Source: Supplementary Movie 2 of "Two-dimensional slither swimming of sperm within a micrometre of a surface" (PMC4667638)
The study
The authors use total internal reflection fluorescence (TIRF) microscopy to film live human and bull sperm very close to a glass surface, and compare their motion with that of sperm swimming in bulk fluid away from surfaces.

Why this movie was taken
It compares human sperm near the glass in media of different viscosity. Thawed donor sperm are stained with SYBR 14 (labels live sperm) and filmed on a glass-bottom dish. Three panels, left to right: a) 20, b) 100, c) 250 mPa·s (nominal values at 20 °C), made with 0.5, 0.875 and 1.125% methyl cellulose in buffered salt solution. TIRF excites dye only within about 1.2 µm of the glass, and signal falls off exponentially with distance. The image is inverted and contrast-adjusted, so stronger fluorescence is darker. "Slither swimming" in the printed label is the authors' name for a way of swimming near the surface. Recorded at 50 frames per second, played in real time; printed clock 0.00 to 9.82 s. Scale bars 20 µm.

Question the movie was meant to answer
How do human sperm move when close to the glass, and does this differ with the viscosity of the medium?

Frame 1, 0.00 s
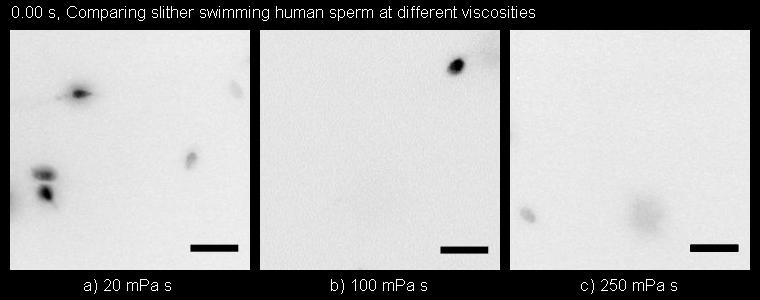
Human sperm are driven by one flagellum, in which dynein motors slide microtubule doublets of the axoneme to make travelling bends that push a flattened, DNA-packed head. At this scale viscous drag dominates and inertia is negligible, so the cell advances only while the flagellum beats. Methyl cellulose raises the resistance to that beat, somewhat as mucus does in the female tract. In other work, sperm gather at surfaces, and thicker media tend to flatten the beat and confine bending toward the tail tip. The experiment asks whether cells at the glass move in a distinct way, and whether load changes it.

SYBR 14 crosses intact membranes and binds DNA, so the film follows mainly heads of live cells, and signal strength roughly reports closeness to the glass. At 20 mPa·s several heads lie at different heights or tilts: two neighbours and one narrow, pointed head give strong signal, while others are faint. The pointed head is probably tilted or edge-on, and the faint trace beside it may be its neck or midpiece. At 100 mPa·s one head sits very close to the glass. At 250 mPa·s one head is weak and another cell is only a diffuse blur, probably deeper. A single frame cannot show who is swimming.

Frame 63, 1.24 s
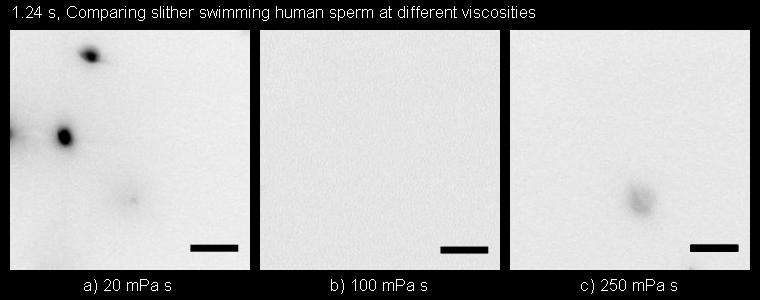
Human sperm swim at the glass in all three media, and the thicker ones do not stop them. At 100 mPa·s one cell enters and crosses the field at roughly 95 µm/s with its head signal strong throughout, so its flagellum probably drives it forward while holding the head against the surface. The neck or midpiece trails behind as a thin line, which supports the earlier reading of that trace. A second cell starts to blur while the two are still some 40 µm apart, passes the first as a faint ring, then reappears faintly along the same course. It probably lifted off and dipped back on its own, rather than rising to avoid a collision.

At 250 mPa·s another cell travels at about 85 µm/s with weaker signal, turning gradually through about 45° clockwise as filmed, so load neither stops it nor keeps it straight. The blurred cell stays roughly in place but sharpens, probably approaching the glass.

At 20 mPa·s, heads differ widely in signal: one fades while travelling at about 90 µm/s, and one nearly stationary blur spreads as that cell probably sinks deeper into the fluid. At 1.24 s different cells replace them at once, so that panel probably switches recordings.

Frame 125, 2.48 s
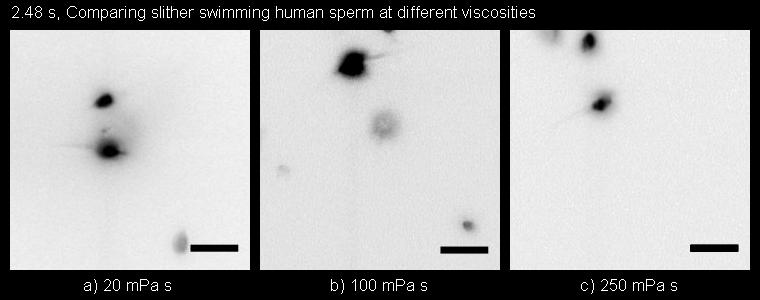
Individual sperm now keep swimming while close to the glass in every medium. At 20 mPa·s one cell enters and holds a nearly straight course at about 55 µm/s, its SYBR 14 signal rising as the head probably settles toward the surface, while neighbours blur and fade at varying heights.

At 100 mPa·s another advances at a similar 58 µm/s. Its head signal becomes very strong and its neck trails behind, consistent with the flagellum pushing from the rear with the head near the glass. At 250 mPa·s one travels at about 75 µm/s along a gently curved path, brings its head closer and shows a faint tail behind, so high load still does not stop it.

Proximity alone does not guarantee progress: a ring-like cell at 100 mPa·s stays put and dims, by lifting or bleaching. It and several others appeared at once in an empty field at 1.36 s, and the blurred cell at 250 mPa·s was replaced by another at 1.30 s, so both panels probably switch recordings here and the earlier cells cannot be followed on.

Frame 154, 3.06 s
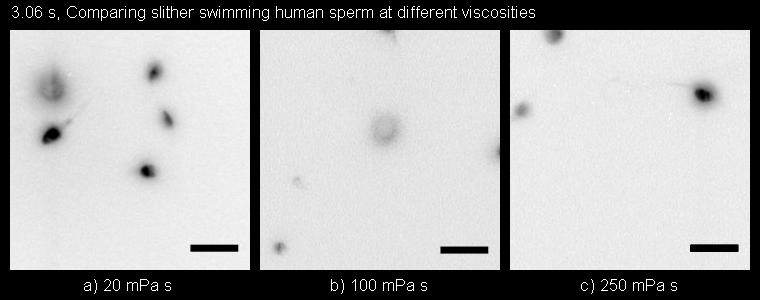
The sperm tail itself now appears at the glass under the heaviest load. At 250 mPa·s one cell covers about 43 µm at roughly 73 µm/s, and a faint line nearly 40 µm long lies behind its head, too long for a midpiece alone. Much of the flagellum must therefore lie near the surface, probably beating in a flattened plane. The line is nearly straight except toward its far end, which fits bending confined to the distal tail. A second cell there fades but keeps a straight course at about 68 µm/s, probably lifting slightly without losing drive.

At 100 mPa·s the strongly labelled cell leaves the field at about 80 µm/s, while the ring-like cell stays put.

At 20 mPa·s speeds vary from about 30 to 90 µm/s. One blurred cell sharpens into a head as it approaches the glass. The fastest head's signal rises, falls and recovers, and its outline narrows, suggesting rocking or rolling, whereas a steadier neighbour holds strong signal with its tail trailing.

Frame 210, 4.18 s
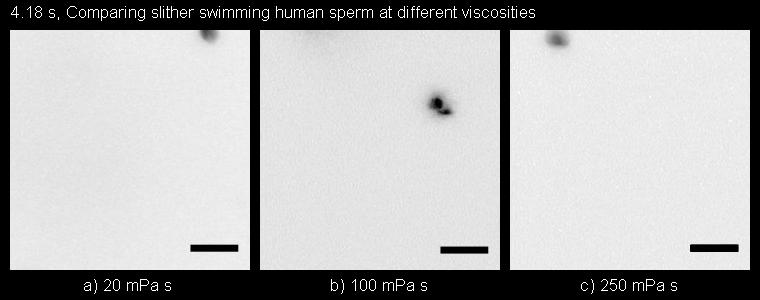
Surface swimming carries most motile sperm out of view, and a near-surface flagellum proves not to be special to heavy load. At 20 mPa·s one head travels with a faint line at least 20 µm long behind it, so roughly half of its tail also lies by the glass. This cell keeps going at about 30–45 µm/s while its signal fades to nothing, so it probably lifts away still beating. The broad blur does the reverse, condensing into a head as it moves at about 50 µm/s and settles toward the surface.

At 100 mPa·s one strongly labelled cell creeps at only about 10–20 µm/s, while another leaves at about 100 µm/s, so closeness does not set speed. The ring-like cell and its neighbours then vanish together, probably another change of recording. A new head covers about 14 µm in 0.18 s, probably passing a nearly stationary cell.

At 250 mPa·s the tailed cell exits at about 73 µm/s; the remaining one shifts barely 2 µm, perhaps weakly motile or stuck.

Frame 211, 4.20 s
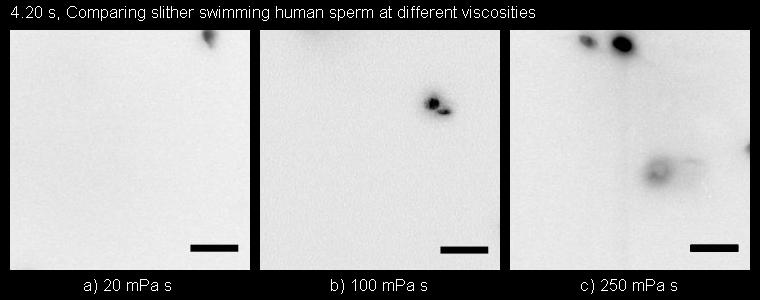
The sperm at 250 mPa·s are almost certainly a new set of cells, because the panel appears to switch recordings. In 0.02 s a cell swimming at 70–100 µm/s covers only 1.4–2 µm, yet the single weak head is replaced at once by at least four cells and the background changes too. This is not a sudden gathering at the glass, and the fate of the apparently stuck cell cannot be judged.

The newcomers sit at different heights. One head gives very strong SYBR 14 signal and must lie close to the surface, and its neighbour is weaker. A third is a broad, faint ring, probably a defocused head deeper in the fluid. The faint line beside it may be its tail or the edge of another head lying deeper still, and one frame cannot tell which.

At 100 mPa·s the head advances nearly 2 µm while the small spot beside it barely moves, which weakly supports a passing cell rather than a head with its own neck. At 20 mPa·s the head entering at the field's edge narrows, perhaps by rolling, but one frame cannot settle it.

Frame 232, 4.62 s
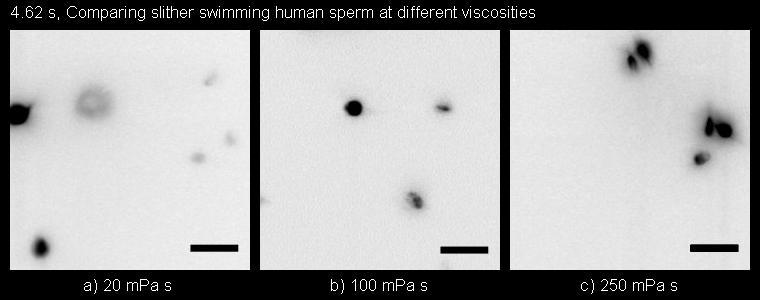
Two human sperm at 250 mPa·s settle onto the glass while still swimming, so heavy load does not stop cells from reaching the surface. The diffuse ring condenses into a head advancing at about 45–55 µm/s. The faint line beside it grows into a second head, so it was a deeper cell and not a tail. That second head narrows, probably turning its flat face edge-on, and its path curves at about 45 µm/s until it lies beside a strongly labelled arrival. Two other sperm pass each other closely without stopping.

At 100 mPa·s the strong head leaves its small neighbour behind at about 80 µm/s, confirming a passing cell. Another sperm crosses at about 100 µm/s with fluctuating SYBR 14 signal, probably rocking, rolling or changing height.

At 20 mPa·s the newly entered head swims in at about 80 µm/s and fades, probably lifting. The whole field then changes at 4.48 s, probably another switch of recording: some newcomers swim at about 55–80 µm/s, while two faint ones barely move.

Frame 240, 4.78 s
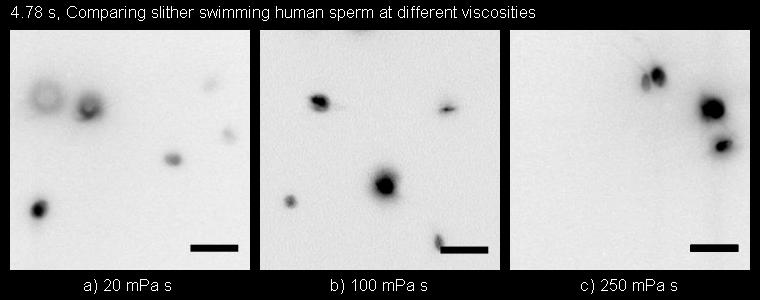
Human sperm change head height far faster than they change course, most clearly at 20 mPa·s. One head advances smoothly at about 70–90 µm/s, but its strong SYBR 14 signal collapses to a faint ring within about 0.04 s, so it probably lifts off while still swimming. A nearly stationary ring beside it brightens, fades and condenses again within roughly 0.15 s; beating probably tips that head toward and away from the glass, though one cycle does not establish a rhythm. A third cell reaches about 100 µm/s, briefly showing its tail behind.

At 100 mPa·s one mottled head gains very strong signal while travelling at about 85 µm/s, probably pressing against the surface, and two more sperm enter.

At 250 mPa·s two heads advance side by side at about 65–80 µm/s with thin tails trailing. Two others merge into one signal while moving on, probably by overlapping. Frames cannot tell whether such pairs are attached, hydrodynamically coupled or merely aligned.

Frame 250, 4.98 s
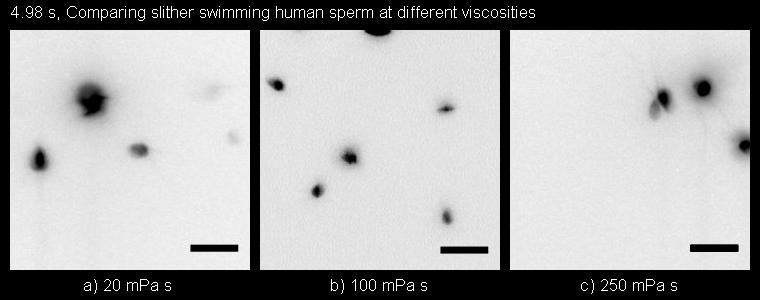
Human sperm can keep swimming while the head is lifted from the glass. At 20 mPa·s the cell that faded to a ring continues toward its nearly stationary neighbour at roughly 90 µm/s, supporting lift-off with the flagellum still beating. The neighbour also becomes a faint ring, then their overlapping signal turns very strong within about 0.1 s. Adding two faint rings could not produce that, so at least one head has probably dropped back to the glass. Nearby, another cell travels at about 100 µm/s with its tail behind.

At 100 mPa·s two heads advance at about 90 µm/s; one weakens without slowing, whereas a slower cell, near 60 µm/s, gains signal. A narrow head barely moves.

At 250 mPa·s the close pair stays together at about 45–60 µm/s. Two strongly labelled signals diverge, one curving to the edge of the field. The other, where two heads had merged, never splits into two heads but comes to trail two faint, diverging lines. Those are probably two flagella, so two sperm may be swimming on with their heads overlapped, though one line could belong to the departing cell.

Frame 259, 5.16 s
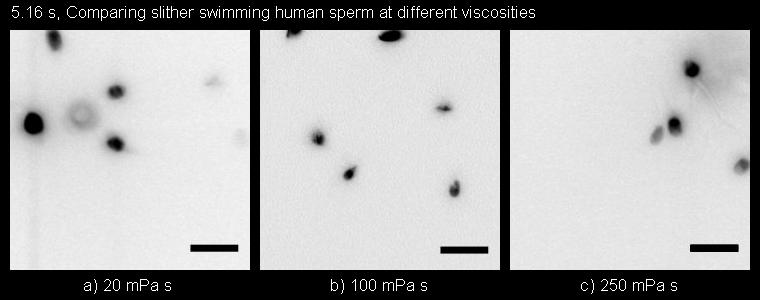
Human sperm change head height and tilt without losing drive. At 20 mPa·s the overlapping pair separates: one head moves on at about 58 µm/s, while the nearly stationary one spreads into a faint ring, then starts to condense. They had crossed, not stuck, and the still cell probably rises and partly returns. A neighbour swimming at about 80–90 µm/s broadens from a narrow outline and gains very strong SYBR 14 signal, so its head is probably rolling flat onto the glass. Another does nearly the reverse in outline, sharpening while gaining signal at about 55 µm/s.

At 100 mPa·s two heads pass in opposing directions at 85–90 µm/s, about 15 µm apart, without obvious deflection; one weakens briefly and recovers. The narrow head still stays put.

At 250 mPa·s the close pair advances at about 60–65 µm/s, but its spacing widens from about 6 to 8 µm, arguing against rigid attachment. The cell at the field's edge weakens as it moves along the edge at about 47 µm/s.

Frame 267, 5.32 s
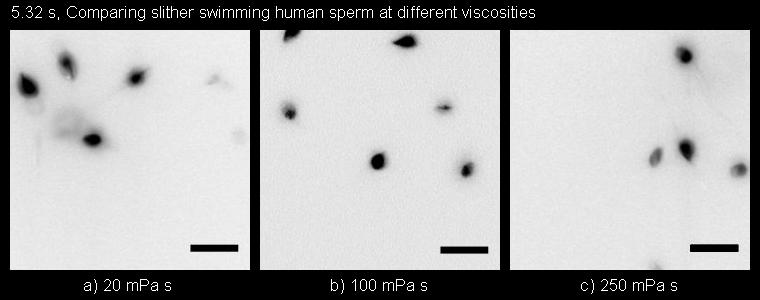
Human sperm keep driving forward while each head rolls, rocks or tilts on its own. At 20 mPa·s the strongly labelled cell reaches about 100 µm/s, trailing its neck and briefly part of its tail. It and three others at about 60–80 µm/s show a tapered leading end, consistent with the narrower acrosomal front of the head lying close to the glass. The slow blurred cell condenses for a moment, spreads almost to nothing, then faintly returns within 0.16 s, so its head probably swings through depth while the cell itself makes little progress.

At 100 mPa·s one head at about 100 µm/s dims and recovers without slowing. Another, at about 80 µm/s, broadens and gains SYBR 14 signal, probably rolling flat.

At 250 mPa·s the close pair diverges from about 8 to 13 µm apart, at roughly 73 and 57 µm/s. Lasting attachment is now very unlikely; the cells were probably just aligned, though earlier hydrodynamic coupling remains possible. The cell at the field's edge advances only about 2 µm, so near-surface speed varies even within one medium.

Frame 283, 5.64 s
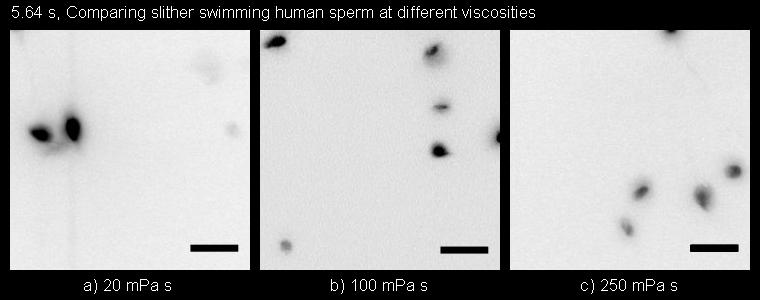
Human sperm at 20 mPa·s show that drive and head height are largely independent. One cell holds about 85 µm/s as its head broadens and takes on very strong SYBR 14 signal, then keeps that signal for over 0.2 s with its neck trailing, probably with the head flat on the glass. Another fades from a strong head to a faint ring, yet continues at about 90 µm/s, probably lifting away still beating. A third crosses close ahead of the strong cell at about 68 µm/s, dims and recovers, without obvious deflection. The nearly stationary blur is lost in haze, so its fate is unclear.

At 100 mPa·s one strongly labelled head travels at about 80 µm/s and another at only 25 µm/s, while a weak newcomer reaches about 100 µm/s: closeness again does not set speed.

At 250 mPa·s the former pair separates from about 13 to 26 µm, supporting mere alignment. Its faster member keeps about 64 µm/s while its signal repeatedly blurs and condenses, probably from head rocking.

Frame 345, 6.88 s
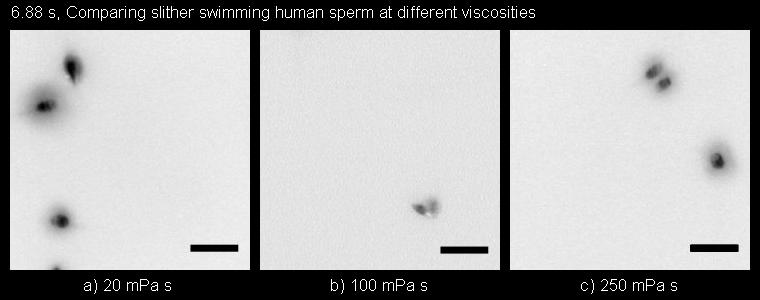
Human sperm at 250 mPa·s keep steering past one another while near the glass. Two cross at about 5.74 s within roughly 8 µm and both swim on. One of them holds about 50–65 µm/s along a curving path, its SYBR 14 signal strengthening as its head probably settles. It then meets an oncoming cell, so the close pair now is an encounter, not aligned swimming. Another cell creeps at about 6 µm/s despite steady signal, so proximity still does not ensure progress.

At 100 mPa·s the cells probably change with another recording. A strongly labelled head then runs straight at about 90–95 µm/s, but weakens where it meets a nearly stationary cell; it may be tilting or lifting over it, though passage is not yet visible.

At 20 mPa·s the blurred cell survived the earlier haze: it returns as a ring, fades and partly condenses while drifting at about 20 µm/s, so its head probably swings in depth on a slowly moving cell. The strong swimmer leaves at about 70–90 µm/s. That panel probably then switches too; one new, strongly labelled head stays put while two others advance at roughly 50 and 95 µm/s.

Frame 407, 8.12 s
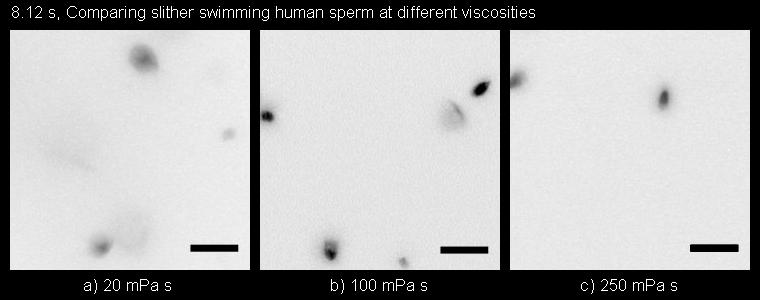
Human sperm near the glass often swim along curves rather than straight lines. At 100 mPa·s one head turns through roughly 85° in a second at about 75–95 µm/s. At 250 mPa·s the two meeting cells pass without sticking, then bend away at about 45–60 and 30–40 µm/s. All three turn the same way as filmed, consistent with an asymmetric or chiral flagellar beat near a surface, though three cells are few.

At 100 mPa·s the earlier encounter resolves first: the moving head spreads into a faint ring, slips past the stationary cell and is lost by about 7.0 s, so it probably lifted over. A new recording follows at 7.06 s. In it a head blurs to a faint ring yet still advances at 30–50 µm/s, probably swimming slightly deeper, while two strongly labelled heads creep at only about 5 µm/s.

At 20 mPa·s the stationary head broadens and almost disappears over 0.8 s, favouring lift-off over bleaching, while a neighbour passes it at about 75–90 µm/s. Another cell keeps a similar speed as its SYBR 14 signal blurs, intensifies and narrows, probably by rolling or tilting. Just before 8.0 s the cells at 250 and then 20 mPa·s are replaced at once, probably by further recordings.

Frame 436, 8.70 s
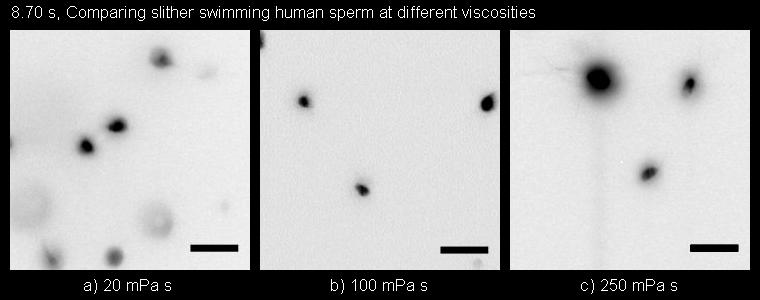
Human sperm at 250 mPa·s press their heads to the glass while holding speed. One cell keeps about 58 µm/s as its SYBR 14 signal climbs from weak and mottled to overwhelming, with a large gain in the last 0.1 s, when it probably rolls flat onto the surface (saturation exaggerates its size). A faint line behind it shows that part of its tail lies near the glass too. Two others advance at about 55 and 66 µm/s. All three bend clockwise as filmed, which strengthens the case for a chiral or asymmetric beat.

At 100 mPa·s another recording probably begins. One narrow head fades away while curving clockwise at about 80 µm/s, probably lifting off still driven, whereas two strongly labelled heads creep at 8–15 µm/s.

At 20 mPa·s two sperm converge from opposite sides at about 80 and 90 µm/s. One gains signal steadily; the other's strong signal blurs and then condenses, probably as its head lifts and returns.

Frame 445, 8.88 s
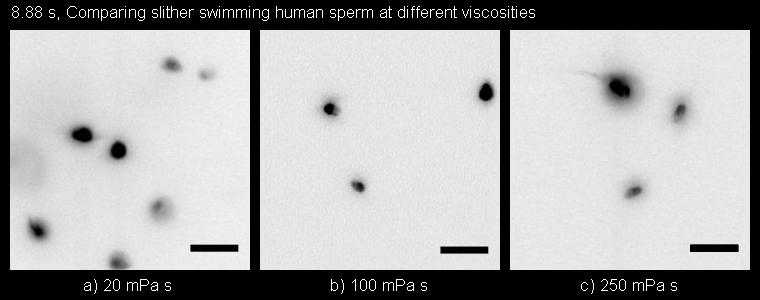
Human sperm swim past one another at the glass nearly in contact without sticking. At 20 mPa·s the converging pair come within about 7 µm, centre to centre, at roughly 75 and 85 µm/s. One sidesteps about 3 µm in 0.04 s as they draw level while the other keeps a smooth course, so contact or flow from the passing cell may have nudged it, though its own head swing could do the same. Both take on very strong SYBR 14 signal, probably flat on the glass, one trailing part of its tail.

Below them, a cell at about 78 µm/s goes from a faint streak to a strong rounded head and back to a narrow, pointed outline in 0.18 s, fitting a roll. In a slower ring-like head the signal spot shifts to the opposite side, so its lowest edge is probably rocking.

At 250 mPa·s all three heads weaken while holding about 50–67 µm/s; lifting or bleaching could explain that. At 100 mPa·s speeds span about 11–62 µm/s.

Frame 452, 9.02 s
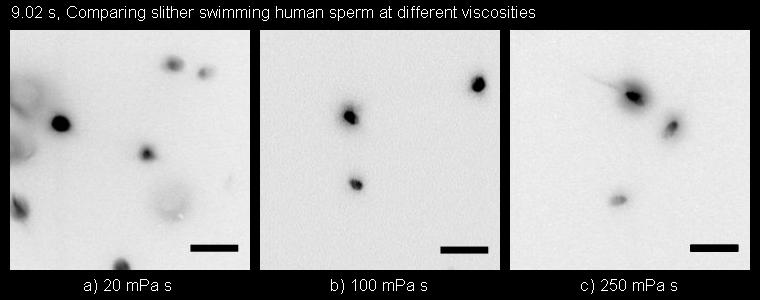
Human sperm at 20 mPa·s part after a close pass with their drive intact, so the encounter left them neither attached nor stalled. The two heads draw from about 17 to 39 µm apart at roughly 72 and 87 µm/s. One keeps very strong SYBR 14 signal, probably flat on the glass; the other weakens mainly in the last 0.06 s without slowing, probably tilting or lifting.

The cell I took to be rolling, at about 85 µm/s, goes from pointed to rounded and back to a narrow streak within 0.14 s. This repeats its earlier sequence at about 0.16 s intervals, favouring periodic rolling or rocking; in other work human sperm near a wall roll about 8 times a second, a similar pace [PMC8249298]. The ring-like head spreads into a broad, faint ring while moving at about 38 µm/s, so it lifts away from the glass, at least briefly, while still swimming.

At 250 mPa·s all three heads advance at about 54 µm/s, one with its tail trailing. Only the lowest fades markedly, which favours lifting over bleaching for that cell. At 100 mPa·s one head gains signal at about 64 µm/s, while the others move at about 33 and 7 µm/s.

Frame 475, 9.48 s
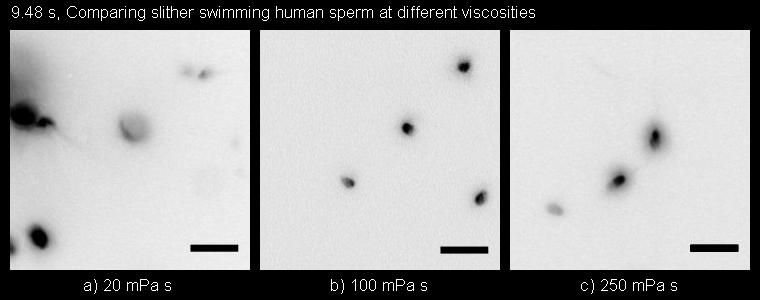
Human sperm repeatedly leave and regain the glass at 20 mPa·s while still swimming. The cell that tilted or lifted after the close pass keeps about 85–90 µm/s as its SYBR 14 signal weakens to a trace, still faintly visible as it reaches the field's edge, so it probably swims on in deeper fluid. Its former partner leaves the field at about 80 µm/s. The ring-like head condenses, then spreads again at about 35 µm/s, so it rocks or bobs. Another blurred head settles to very strong signal in 0.24 s at about 65–70 µm/s. The rolling cell is probably the strong head now at the crowded edge.

At 100 mPa·s a newcomer curves clockwise at about 75 µm/s as it nears the surface; the others move at about 53, 20 and 8 µm/s.

At 250 mPa·s all three keep bending clockwise at about 47–69 µm/s. One gains signal, which argues against bleaching as the cause of its earlier dimming. Another's arched tail shows that flagellar bending also lies near the glass.

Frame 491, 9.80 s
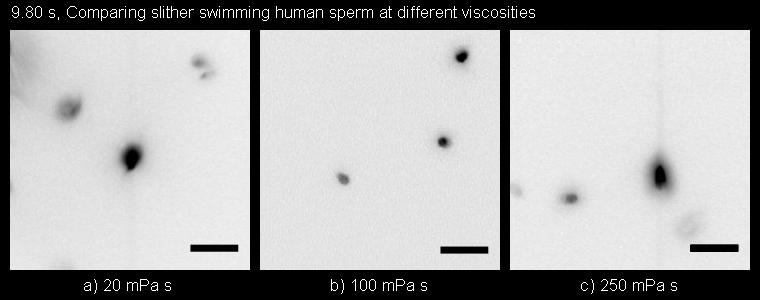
Human sperm at 20 mPa·s keep rocking or rolling their heads between deeper fluid and the glass while advancing. The ring-like cell moves at about 30–40 µm/s, partly condenses, spreads into a faint ring, then collapses within 0.06 s into a very strong, pointed SYBR 14 signal, the two condensed phases about 0.13 s apart. A head emerging from the crowded edge nearly vanishes and returns within about 0.2–0.25 s, so dimming there is not bleaching. Nearby, a flickering head that has crept up to a still one now shifts around it. They are two cells, because both heads were separate before they met.

At 250 mPa·s one head strengthens steadily at about 52 µm/s. The line behind it bends and swings before straightening, so it is a beating tail, and head and flagellum both run along the surface. A faint ring enters at about 90–100 µm/s, so a probably deeper cell outpaces it. Another weakens at about 67 µm/s.

At 100 mPa·s one cell exits at about 73 µm/s; the rest move at 51, 14 and 8 µm/s. Across this film, cells clearly swimming average about 74, 81 and 62 µm/s from the thinnest to the thickest medium, with wide overlap, and head signal fluctuates most at 20 mPa·s.

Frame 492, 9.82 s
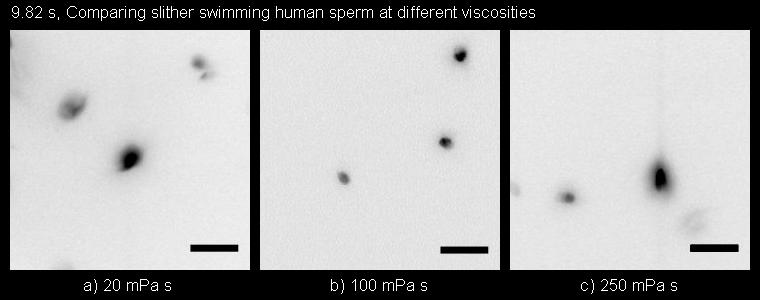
Human sperm at 20 mPa·s can swing the head within a single video frame, much faster than the cell changes course. The strong, pointed head moves only about 1 µm in 0.02 s, yet its tapered end turns by roughly 30° and its SYBR 14 signal stays very strong. Its flagellum is probably yawing the head as it beats, while the head stays against the glass; a partial roll could also shift the brightest edge. Its neighbour advances at about 70 µm/s and its faint outline lengthens, with signal concentrated along one side, so that head probably lies tilted with one edge lower.

At 250 mPa·s the strong head keeps its outline and its direction at about 50 µm/s with its tail trailing, and the faint, probably deeper ring weakens at about 100 µm/s. At 100 mPa·s the three heads hold their shapes as they move 1 µm or less. This fits steadier heads in thicker media, but one frame step and so few cells cannot establish it.

